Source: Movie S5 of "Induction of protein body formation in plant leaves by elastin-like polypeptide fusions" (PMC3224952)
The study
The authors express fluorescent proteins, with or without an elastin-like polypeptide (ELP) tag, in leaves of the tobacco relative Nicotiana benthamiana by infiltrating Agrobacterium. They send the proteins to different cell compartments and ask how the tag affects their amount and location.

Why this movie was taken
It is one of several time-lapse films of living leaf epidermal cells expressing pPGEK, which is GFP fused to ELP with a secretory signal peptide and a KDEL endoplasmic reticulum retention signal. No drug or mutant protein is mentioned for this film. Green is GFP fluorescence and shows where the fusion protein is; nothing else is labelled. The authors call the round green structures protein bodies (PBs). Single panel, confocal, 200 frames over 8 min 15 s (about 2.5 s apart). No clock or scale bar is visible in the first and last frames; the scale, the days after infiltration and whether the silencing suppressor p19 was co-expressed are not stated.

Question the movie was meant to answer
How do the green structures behave over several minutes in living cells, and does this differ between structures or between parts of the field?

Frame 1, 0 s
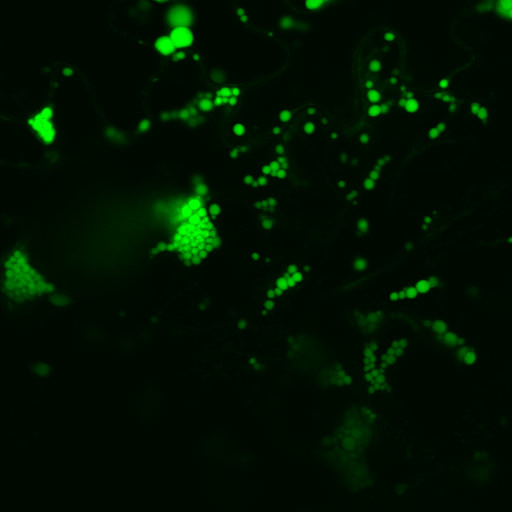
These leaf epidermal cells are making a GFP-ELP fusion that enters the endoplasmic reticulum (ER) by its signal peptide and is returned there by KDEL retrieval from the Golgi. ELP chains self-associate when concentrated, so the fusion probably condenses inside the ER, swelling it into protein bodies. In such cells a large vacuole presses the cytoplasm into a thin cortical layer crossed by strands, and in plant cells generally myosins moving along actin drive ER movement and streaming. The film asks whether protein bodies share that traffic, and whether all do so equally.

At the start, the cells hold most of their detectable fusion in round bodies of widely varying size. Very faint oblique threads and a fine mesh between them are probably ER strands carrying far less fusion, and sinuous lines mark thin cytoplasm along the lobed cell borders. Many bodies are single or lined up in short rows, as if confined to strands or narrow cortical cytoplasm. Others pack into dense clusters, perhaps in thicker cytoplasm such as around a nucleus, which is unlabelled. Even there, neighbours keep distinct round outlines; in other work an ER membrane surrounds each ELP body but stays continuous with the ER [PMC4876836]. Brightness differs between regions, from uneven expression, focal depth or both. One frame cannot show which bodies are moving.

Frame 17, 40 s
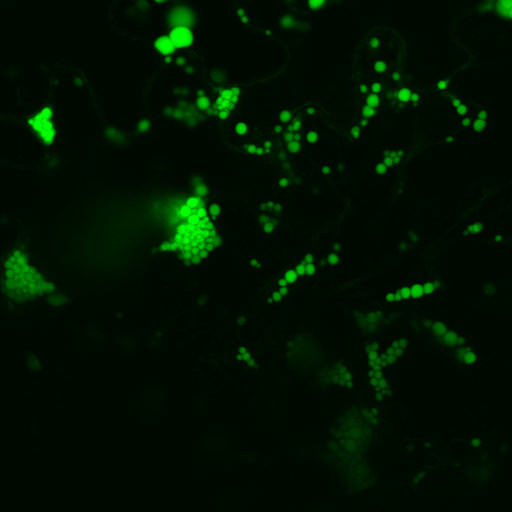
The protein bodies do not all share the same traffic. Over 40 s, bodies scattered through the cytoplasm on one side of the field are carried along and regrouped, while the dense clusters and the two largest bodies stay put, so the motion is not drift of the whole leaf. Neighbours also differ in speed: one single body creeps toward a short row and ends beside it, while a nearby one runs in much the same direction about half as fast again, brightens, then is gone by about 17 s, having left the focal plane or moved off quickly.

Groups come apart and re-form. One small cluster disperses by about 20 s, another gains members, and several small bodies join the end of a row within the looped cytoplasm by 32 s. Bodies in contact keep separate outlines, with no clear fusion. Patchy, differing speeds and directions fit actin-myosin-driven streaming along strands, though actin is unlabelled. The still clusters are probably held by crowding, or lie in cells or cytoplasm with little streaming.

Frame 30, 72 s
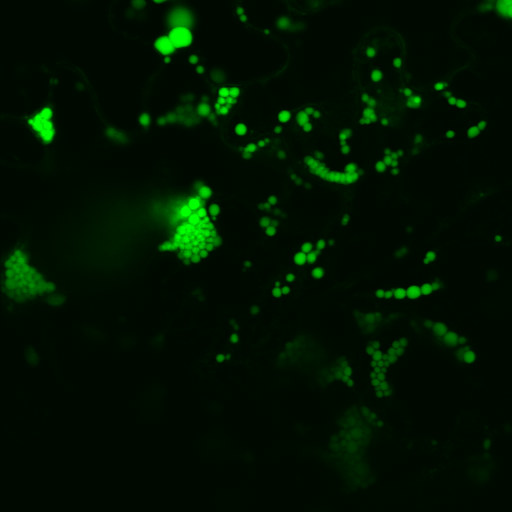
The streaming cytoplasm now draws a loose group of protein bodies into single file. The group first gathers slowly; then, between about 55 and 67 s, most of its members run out along a curved path. One large neighbour hardly moves and a few others remain behind. The leading bodies then slow while those behind catch up, so by 72 s the file has become a tightly packed, beaded arc. Its shape suggests a narrow cytoplasmic strand, probably with actin-myosin driving the flow and a bend or junction slowing the front. The beads are still discernible, so this looks like queuing rather than fusion into a tube.

Elsewhere, the oblique row breaks into two groups and a small cluster strings out and separates. Another row slides slightly along its own length with its order kept, as if its bodies share one track. The dense clusters still hold their places, so transport remains local, and association among mobile bodies is reversible.

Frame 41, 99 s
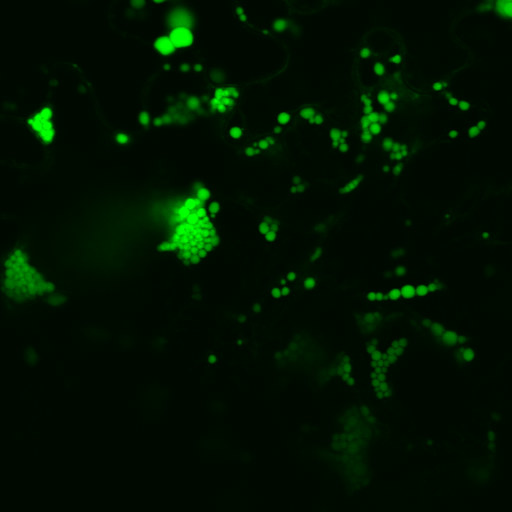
The packed arc was a temporary queue. Between 72 and about 82 s its protein bodies round the bend and run up a steep path toward the looped cytoplasm, where by 90-99 s they spread into separate round bodies among those already there. Recovering distinct bodies argues against fusion into one body even when they are pressed together. It does not show that they are detached from each other: in other work, ELP bodies remain part of the ER and exchange contents through it [PMC4876836].

A smaller, dimmer train then appears in the arc's former place and by 99 s turns up the same bend. This repeat points to a persistent track, probably an actin-lined ER strand, rather than chance drift. Streaming is not uniform nearby: a central group bunches up and then fades almost in place by 99 s, probably carried out of focus rather than losing its protein, while small bodies beside it move the opposite way.

The beaded row creeps along its own axis with its order intact, and the dense and Y-shaped clusters stay put, so the rapid traffic remains confined to particular strands.

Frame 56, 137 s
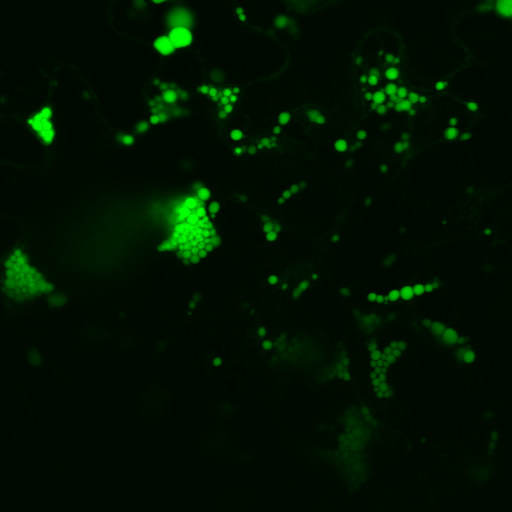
The looped cytoplasm now both receives protein bodies and sends some out. By 104 s the dim train has followed the bend to the loop's lower margin. From about then, small bodies leave that margin one or two at a time and run the other way, obliquely across the cell; the first pair crosses in about 20 s and then slows near other small bodies. Reuse of one line by successive bodies suggests a second persistent strand, with a direction opposite to the one that feeds the loop. Within the loop, the elongated column loosens into a broad group of distinct bodies by about 119 s, probably because the cytoplasm there widens or flow slackens.

Just outside it, small bodies swing around a larger neighbour and leave by 137 s, while the large one shifts only slightly. Greater drag or tethering could explain this. A small trefoil lines up in single file by about 119 s and then stays nearly still, so alignment need not mean rapid transport.

The compact cluster beside the wavy cell border also opens into a triangle, showing that some tight packing is reversible. The largest dense and Y-shaped clusters remain fixed.

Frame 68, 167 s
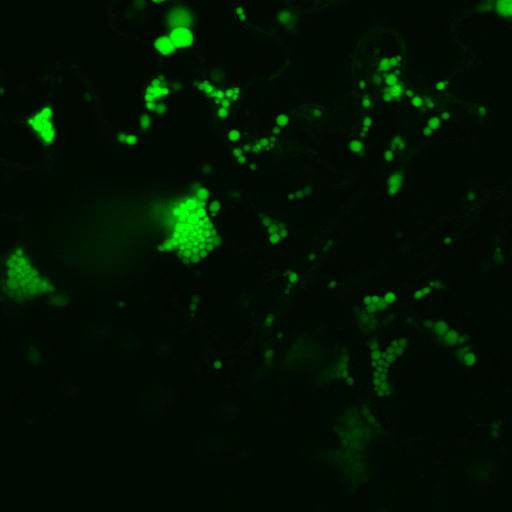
The looped cytoplasm now redistributes its protein bodies. From about 152 s its broad group draws out into a string along one side and a branch on the other, leaving a tighter core, as if bodies were being pulled into separate strands. Single small bodies still run out along the oblique strand, and one stops midway from about 149 to 162 s before moving on, so movement there is intermittent. Just outside the loop, a large body stays almost still until about 157 s, then moves toward the neighbouring path. Its sudden release suggests that local flow or tethering, not size alone, sets when a body moves.

A blurred group below the loop sharpens and brightens as it creeps away from it, probably entering the focal plane rather than gaining protein.

The beaded row loses its integrity: it compresses, splits by about 152 s, and its larger part folds into a two-tiered cluster by 167 s. Its bodies remain distinct, so they were not permanently linked. The largest dense and Y-shaped clusters still hold, while another small cluster tightens.

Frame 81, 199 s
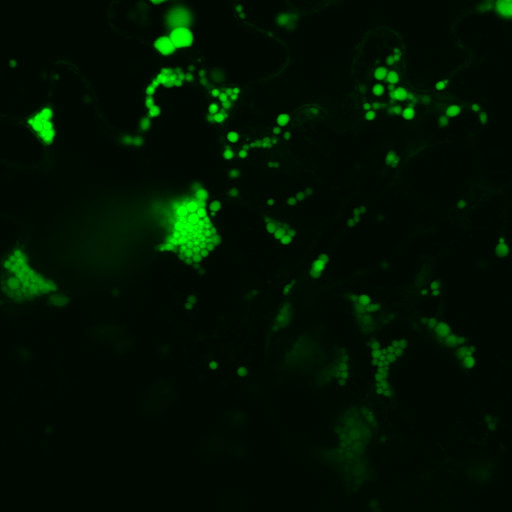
The loop's cytoplasm now exports protein bodies in bursts along the oblique strand. The group that had been creeping away from the loop accelerates roughly fourfold to a peak near 179 s, then slows to about half that speed by 189 s, still compact. By 194 s it has loosened where the path bends, and its dimmer remains continue along a distinctly steeper line. From about 184 s smaller groups follow, starting slowly, speeding up across the cell and slowing again on reaching the bend. Reuse of the path fits a strand with aligned actin, and the shared slowing suggests a junction where drag rises or motor drive weakens.

Traffic near the loop runs both ways: the large, recently released body moves into the loop region and slows among the bodies there while these groups leave. Adjacent strands of opposite polarity could explain this.

Beside the largest bodies, a tight cluster unfolds into a beaded arch between about 170 and 182 s and then lengthens, while its neighbour's row folds into a bunch. These bodies too were only loosely associated. The largest dense and Y-shaped clusters still hold.

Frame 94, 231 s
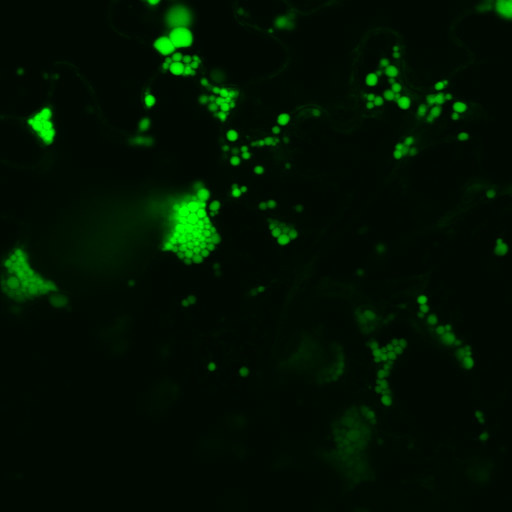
The export strand runs down while the next load assembles. The last compact groups move obliquely away from the loop, the main one by about 209 s and a smaller one through about 226 s, and by 231 s the strand is almost empty. Meanwhile protein bodies gather just outside the loop, and from about 221 s a new group edges into the site where earlier groups began. Burst size may therefore depend on how many bodies accumulate there, not only on motor activity.

Beneath the largest bodies, the arch breaks between about 209 and 221 s: its crown condenses into a rosette around a larger body, leaving only a few bodies in its arm. That larger body probably arrived or came into focus; no fusion is visible.

Near the main dense cluster, a small body travels several diameters to meet a larger one while a neighbour moves the opposite way, which suggests separately oriented tracks. The Y-shaped cluster is not wholly fixed, since its stem loosens and lengthens slightly, but the dense clusters hold.

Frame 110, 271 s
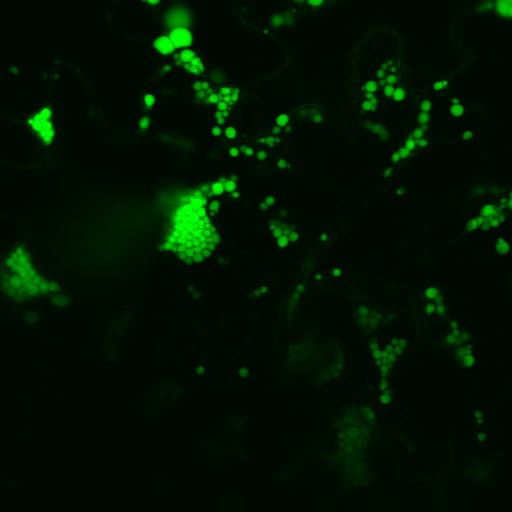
The assembled load now launches, and its speed changes along the route. The leading protein bodies string out by about 244 s, run quickly across the cell until about 259 s, then slow and bunch where another faint path joins. By 271 s their elongated, dimmer remains bend onto a steeper line, probably changing strands and leaving focus. Two small bodies creep steadily toward the same place from another direction, so flow differs sharply even between converging tracks. Behind the burst, a beaded file forms but advances little, with only single small bodies running ahead. Accumulation alone therefore does not trigger release; local motor engagement or resistance may matter too.

The main dense cluster holds its core but not its margin: from about 251 s, larger bodies extend from its edge in a short arm and meet a small group outside. Its edge bodies can evidently be mobilized. Nearby, scattered bodies line up into a curved chain below the loosening central cluster, still as distinct beads. The Y-shaped cluster also remodels slowly: its arms hold while its stem thins to a narrow neck.

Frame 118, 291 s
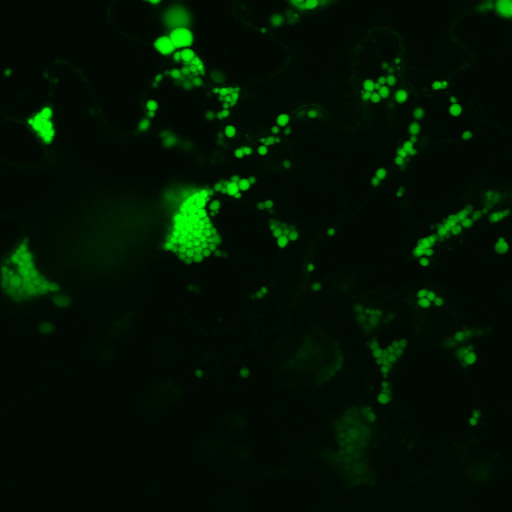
Traffic jams now form and clear differently on two strands, so local resistance seems to shape bursts as much as supply does. At the field edge, a mobile group of protein bodies pulls apart: its front members run obliquely inward until about 279 s, then slow. Between about 284 and 289 s a few dim bodies slip past this front and run quickly inward at a shallower angle, so the way ahead is open to some cargo, perhaps at another depth. Followers arriving from the edge then close the gap, building a long, packed train by 291 s. Its beads stay distinct, as in the earlier arc, which again suggests queuing behind a stalled front.

On the export strand, the beaded file drains only from its tip. A small pair runs ahead quickly to about 281 s and then nearly stops, while two larger bodies detach and creep after it. The drag probably differs along the strand, or motor engagement is intermittent.

The main dense cluster's arm lengthens outward while its core holds. Part of the central cluster appears to move toward the group beneath the largest bodies, so clusters can exchange members. The Y-shaped cluster's stem parts at its neck by about 286 s.

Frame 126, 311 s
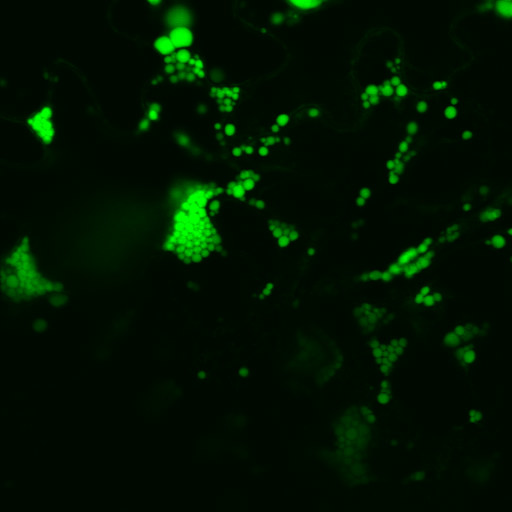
The jam at the field edge takes on more cargo and then leaks from its tip. While its front creeps, a second wave of protein bodies runs in from the edge from about 294 s and closes the gap by 303 s, lengthening the queue. A few faint bodies slip ahead of the front between about 296 and 301 s; after 306 s the tip itself draws out, and by 311 s a single file leads inward at a shallower angle. The cytoplasm may narrow or bend onto another strand here. Some bodies look elongated or merged, but beads remain visible along the train, so crowding or smear during scanning is likelier than fusion.

On the export strand, a tiny pair overtakes a larger pair and dims by 311 s, while the larger pair advances steadily and the file behind only creeps. Size may affect drag, but the two pairs may follow different tracks.

The loop's loose group aligns into a row reaching the neighbouring large body, and the rosette beneath the largest bodies opens. The main dense cluster's outer group shifts farther outward while its core holds, and the Y-shaped cluster stays parted at its stem.

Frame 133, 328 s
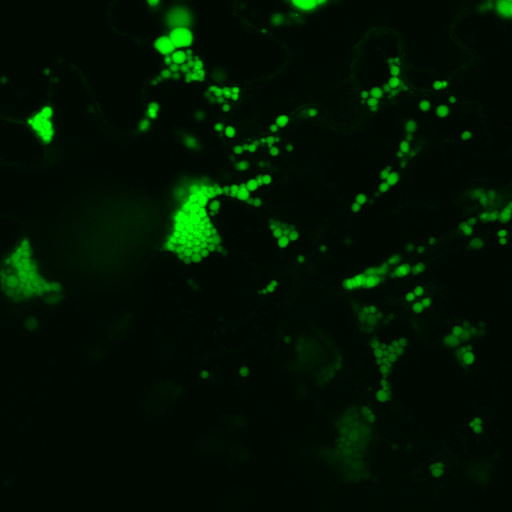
The jammed protein bodies now advance together instead of leaking away one by one. The single file at the tip vanishes by 313 s, having run off or left focus. The remaining bodies first compact into a blunt clump, then from about 316 s creep steadily inward, several abreast, beyond where the file's tip had been, so the path ahead is not limited to one body's width. A follower group joins the rear by about 323 s, but afterwards the tail thins while the front stays packed. The front therefore still seems to meet the most resistance, perhaps from crowding or weaker motor drive. A new load gathers at the field edge, so supply remains pulsed.

The main dense cluster's outer group unfolds into a beaded arm still touching the core, probably drawn along a strand; the core itself holds. In the loop, the row breaks into a column and a separate bunch. The export strand's larger pair has slowed to a creep, showing that speed on this strand is intermittent. The Y-shaped cluster's parted stem rejoins by about 328 s, so its pieces stay close enough to reconnect.

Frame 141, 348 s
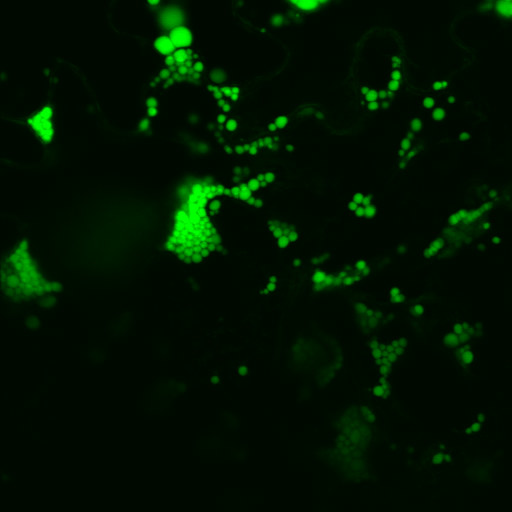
The jam releases from its front. The packed protein bodies advance fastest until about 336 s, bunching as they go, then slow. By 348 s the clump has opened into a thinner beaded train behind one large body. Those beads weaken the case for fusion within the clump and suggest that crowding was reversible.

At the field edge, small bodies run ahead toward the jam by about 336 s while the main load first gathers into an open ring. From about 341 s this load draws into elongated files heading inward, as if divided between neighbouring strands, so supply is again pulsed.

On the export strand, the leading larger pair stalls. A following group closes the gap, quickest between about 331 and 336 s, and joins it in a rosette by 346 s, another sign that local drag or motor engagement sets the spacing.

The rosette beneath the largest bodies loosens, and a nearby group begins to string out. The main dense cluster's core and the Y-shaped cluster hold.

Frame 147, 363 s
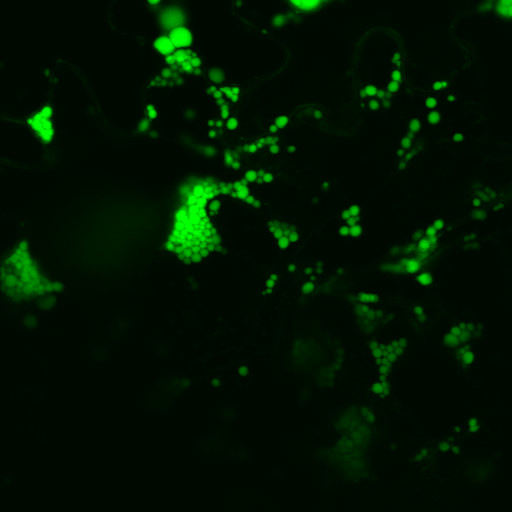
The cytoplasm strips the earlier train down to its large leading protein body while packing the next load behind it. The leader creeps inward at nearly the same slow rate throughout, even as its followers stretch out, dim and mostly disappear between about 353 and 361 s. They probably left the focal plane or moved to another strand; some may have moved back toward the load, but I cannot follow them individually. The leader's unchanged pace suggests that its own drag or motor engagement sets its speed, not pushing from behind.

The incoming files' rear advances farther than their slowing front, so by 363 s they form a compact clump with beads still visible, another reversible-looking queue.

On the export strand, the rosette restarts slowly and lengthens into a two-deep stack. A nearby trefoil unfolds into a short file while travelling steadily. The main dense cluster's arm starts to break up, and the curved chain's near end condenses into a clump; the dense core and Y-shaped cluster hold.

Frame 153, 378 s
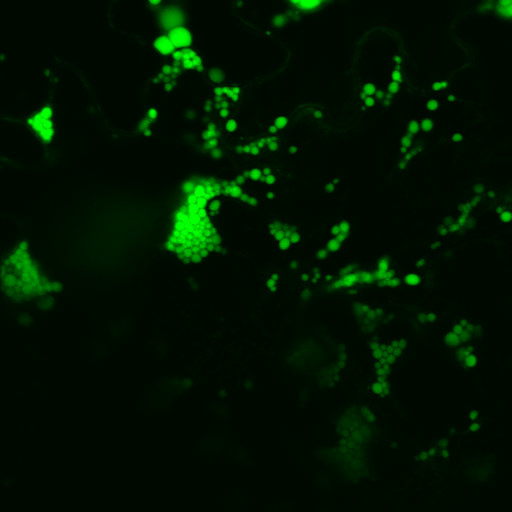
The compact load unpacks from its front and then jams again, repeating the pulsed cycle along this route. Its leading protein bodies draw out at a shallower angle, fastest until about 371 s, while the rear still lies along a steeper line. The front then nearly stops by 376 s and the rear folds in behind it. This fits streaming around a bend or strand junction with local resistance ahead, although blurred outlines here do not establish fusion.

A large body beside this train only creeps, so adjacent cargo is driven or held differently. The former leader almost halts and dims, probably sinking out of focus; its earlier steady pace was temporary. At the field edge, a new beaded group strings inward.

The export strand's stack travels steadily and narrows toward single file. Below the central cluster, the chain's end clump separates and moves away, while a small body travels toward the main dense cluster's arm. The dense core and Y-shaped cluster hold.

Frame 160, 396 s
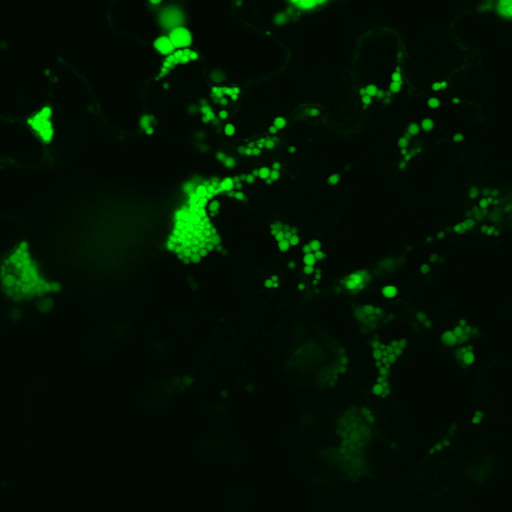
The streaming cytoplasm keeps pressing the jammed train together from behind. Its front barely advances while the rear protein bodies close in, mainly before about 391 s, leaving a short, bright clump. Bodies probably stack in depth or leave focus, since individual outlines are lost; fusion cannot be tested here. The large body alongside keeps creeping past on a diverging line, so it is driven independently of the jam. At the field edge, the next load bunches until about 388 s, then strings inward.

The export strand's stack advances steadily but widens again by 393-396 s, so its narrowing was temporary.

Beneath the largest bodies, the rosette and loose neighbours regroup into one beaded arc. Below the central cluster, some bodies move away from the main dense cluster while a pair approaches its arm, suggesting opposed tracks. The small body reaches that arm by about 388 s; one branch then shortens as the other edges outward. The dense core and Y-shaped cluster hold.

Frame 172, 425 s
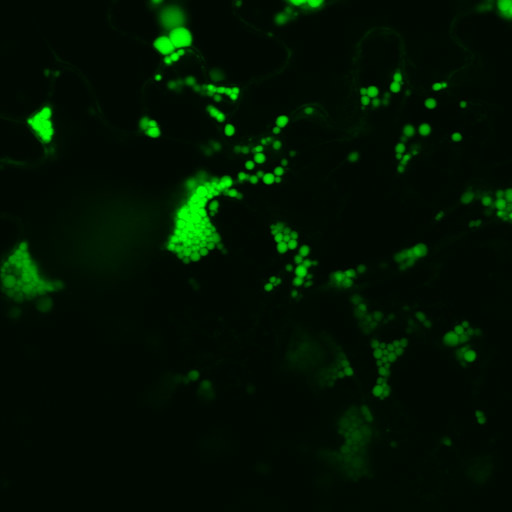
The streaming cytoplasm clears its jam before the next load arrives. The packed clump shrinks and fades by 405 s, leaving a faint inward trail, so its protein bodies probably moved onward or out of focus. A vanguard runs in along the same route, quickest between about 410 and 415 s, then slows and bunches close to the old jam by 425 s. Renewed queuing there points to a lasting bend, junction or zone of weak motor drive. The large body that had crept past the jam on a diverging line meets a small dim cluster by about 415 s, dims and stops there, so cargo from this route can dock in a still cluster.

Behind the vanguard, the field-edge load draws into a long beaded train by 415 s, then splits: the front joins the vanguard while the rear lags as a clump. A lone body in the cytoplasm above creeps steadily the opposite way, so flow direction is local.

Beneath the largest bodies, the arc sheds members, and a dim file now reaches toward the central row, suggesting exchange between them. The main dense cluster's arm and the row above it loosen into one open group; the core and Y-shaped cluster hold.

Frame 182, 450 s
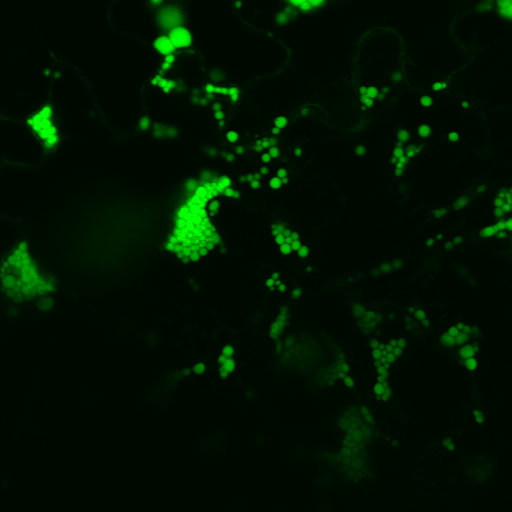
The streaming cytoplasm now carries its protein bodies past the old jam rather than packing them there. The vanguard is gone by 430 s. The load behind it draws into a short file, crosses the old jam at about 438 s at almost the pace it had kept since 425 s, and disappears by 443 s, leaving a faint streak. This site therefore does not always slow traffic; jamming may depend on how crowded the cytoplasm ahead is, or on which neighbouring strand a load takes. A smaller, dimmer string is already following by 450 s, with more bodies gathering at the field edge.

As that file vanishes, the export strand's rosette comes apart and a column runs off along a steep line, dimming as it goes. This resembles the turn seen near 271 s, so a persistent junction is likely. Field-edge bodies may have joined the column, but the gap is too quick to follow. A trefoil alongside stays, and the group behind only creeps forward. Farther along the cell, a blurred group sharpens and edges toward the junction, probably rising into focus.

Beneath the largest bodies, small bodies regroup into a hanging chain. The dense core and Y-shaped cluster hold.

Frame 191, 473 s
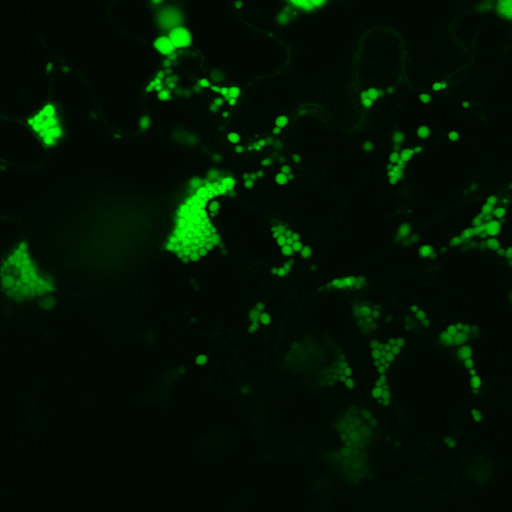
The streaming cytoplasm again splits one supply of protein bodies among neighbouring strands that move at different rates. The dim string runs inward and fades by 463 s. Behind it, a short train leaves the field-edge load at about 458 s, apparently catches a slowing pair, and runs on as a compact group along the same line at a fairly steady pace. On the strand just above, a large body that arrives alongside slows to a creep after 463 s, so neighbouring cargo is driven or held independently. The edge load first gathers, then from 468 s draws out into a tapering fan, probably as separate strands pull on it.

Near the junction, the steep column fades away. Beyond it, the group that had just come into focus stretches into a file and travels the opposite way, toward the junction, bunching by 473 s. Its movement beside a nearly still single body again points to local motor engagement and separately oriented tracks. The trefoil at the junction stays compact until about 463 s, then only stretches into a short row.

A peripheral cluster trails its large bodies into a beaded file. A small bright cluster at the far cell border has begun to open outward, while the main dense core and Y-shaped cluster hold.

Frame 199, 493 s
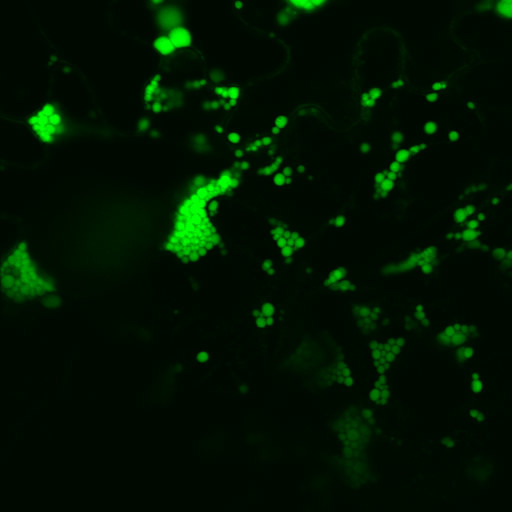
The streaming cytoplasm repeats its pulsed delivery to the old jam as the film ends. The compact group ahead runs on and disappears by 480 s. Two large protein bodies then creep inward on neighbouring lines, blur around 480-483 s, sharpen again and converge at the old jam by 490 s. Their return supports passage through another depth, not loss of protein. From the edge load, a beaded train separates with a steadily advancing front, while a large body alongside lags. Its rear bunches by 490 s as the tip smears forward.

One body creeps out from the small cluster just beyond this route, moves quickly between 485 and 490 s, then slows, again suggesting intermittent motor engagement. The export strand's group lengthens slowly, and the peripheral file breaks apart.

The main dense core and Y-shaped cluster still hold. Overall, protein bodies move as local cytoplasm does, probably as swollen parts of a moving ER rather than free vesicles, as other work proposes [PMC4876836]; motors and tethers remain inferred in this film, and I saw no clear fusion.

